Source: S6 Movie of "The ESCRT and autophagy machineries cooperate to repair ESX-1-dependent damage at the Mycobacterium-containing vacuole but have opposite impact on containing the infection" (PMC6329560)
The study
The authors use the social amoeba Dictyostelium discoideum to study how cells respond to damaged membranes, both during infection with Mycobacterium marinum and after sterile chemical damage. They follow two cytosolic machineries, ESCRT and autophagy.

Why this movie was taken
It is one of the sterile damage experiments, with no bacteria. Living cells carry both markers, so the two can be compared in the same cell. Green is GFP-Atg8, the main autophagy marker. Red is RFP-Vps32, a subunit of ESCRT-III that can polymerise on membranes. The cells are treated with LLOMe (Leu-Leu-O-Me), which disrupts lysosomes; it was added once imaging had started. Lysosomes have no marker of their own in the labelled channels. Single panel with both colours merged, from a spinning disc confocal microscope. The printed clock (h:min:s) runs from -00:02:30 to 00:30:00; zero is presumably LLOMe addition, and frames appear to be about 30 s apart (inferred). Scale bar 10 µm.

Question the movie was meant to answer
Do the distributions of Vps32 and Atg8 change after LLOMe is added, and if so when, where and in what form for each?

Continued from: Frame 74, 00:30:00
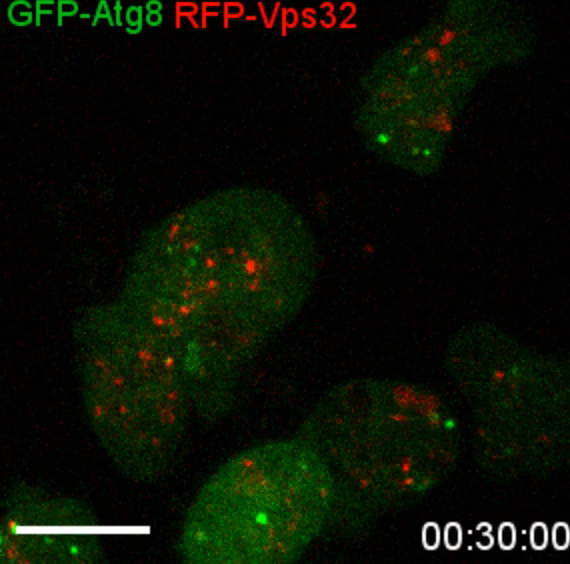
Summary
Dictyostelium keeps soluble ESCRT-III subunits and cytosolic Atg8 in reserve, so both can be recruited when lysosomal membranes are injured. At -00:02:30 Atg8 is mostly diffuse with rare puncta, and Vps32 forms a few spots in some cells. Vps32 gathers into faint patches between 00:00:30 and 00:02:00, brightens from about 00:03:00, forms clusters and arcs around darker centres by 00:10:30, probably lysosome rims, and levels off at about 00:12:00 to 00:15:00. Meanwhile the cells round up and nearly stop from about 00:02:30 to 00:06:00, then crawl again. Atg8 puncta increase from about 00:05:30, from one to four in the field before zero to about 20 by 00:08:00, though numbers fluctuate. From 00:16:30 Atg8 also forms rings and patches, some capped by Vps32, some without it. Both proteins remain assembled at 00:30:00. From other work, ESCRT can help repair damaged lysosomes and autophagy can clear those that stay broken (PMC7224388), and Atg8 can also attach directly to damaged lysosomes in mammalian cells (PMC10561555). The order here fits rapid ESCRT action with autophagy joining at a subset of compartments, but neither resealing nor degradation was seen.

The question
Yes, both distributions change, with different timing and form. Vps32 responds within about two minutes as many dots, clusters and partial rims inside the cell (compare -00:02:30 with 00:02:00 and 00:10:30). Atg8 follows at about five to seven minutes as mostly separate dots (00:06:30, 00:10:30), then also as rings or patches 1 to 2 µm across (00:16:30, 00:19:30, 00:24:00). Until about 00:09:00 Atg8 dots lie near Vps32 no more often than chance. From 00:12:00 about a third do, roughly twice chance, and about one in six overlaps it. The movie answers clearly for Vps32, and partly for Atg8, because basal puncta and focus changes blur its onset. Where they assemble is only partly answered, since lysosomes are unmarked here and no untreated control is shown. In a companion LLOMe movie with dextran-filled endolysosomes, many Vps32 and Atg8 spots lie on or beside the dextran, which supports lysosomes as the site.

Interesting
1. Vps32 outlines compartments as separate dots (00:11:30, 00:16:30), not a continuous coat. Each dot might mark one lesion, or the ring might be clustered small vesicles. Moderately sure of the pattern, unsure of its cause. Test with a lysosomal membrane marker, fast z-stacks and correlative electron microscopy.

2. Neighbouring compartments in one cell differ: an Atg8-rich patch with little Vps32 lies near Vps32 clusters with little Atg8 (00:24:00). This could reflect damage severity or stage of repair. Fairly sure of the difference, though focus contributes. Track single lysosomes with a pH-sensitive cargo and a galectin damage reporter, with and without ESCRT function; atg1 mutants would help separate enclosure from direct Atg8 attachment.

3. A compact Vps32 spot in the top cell stays bright and uncoated by Atg8 (00:10:30, 00:24:00). It may be inert aggregate or stored fusion protein; this is a guess. Test by photobleaching, and by tagging endogenous Vps32.

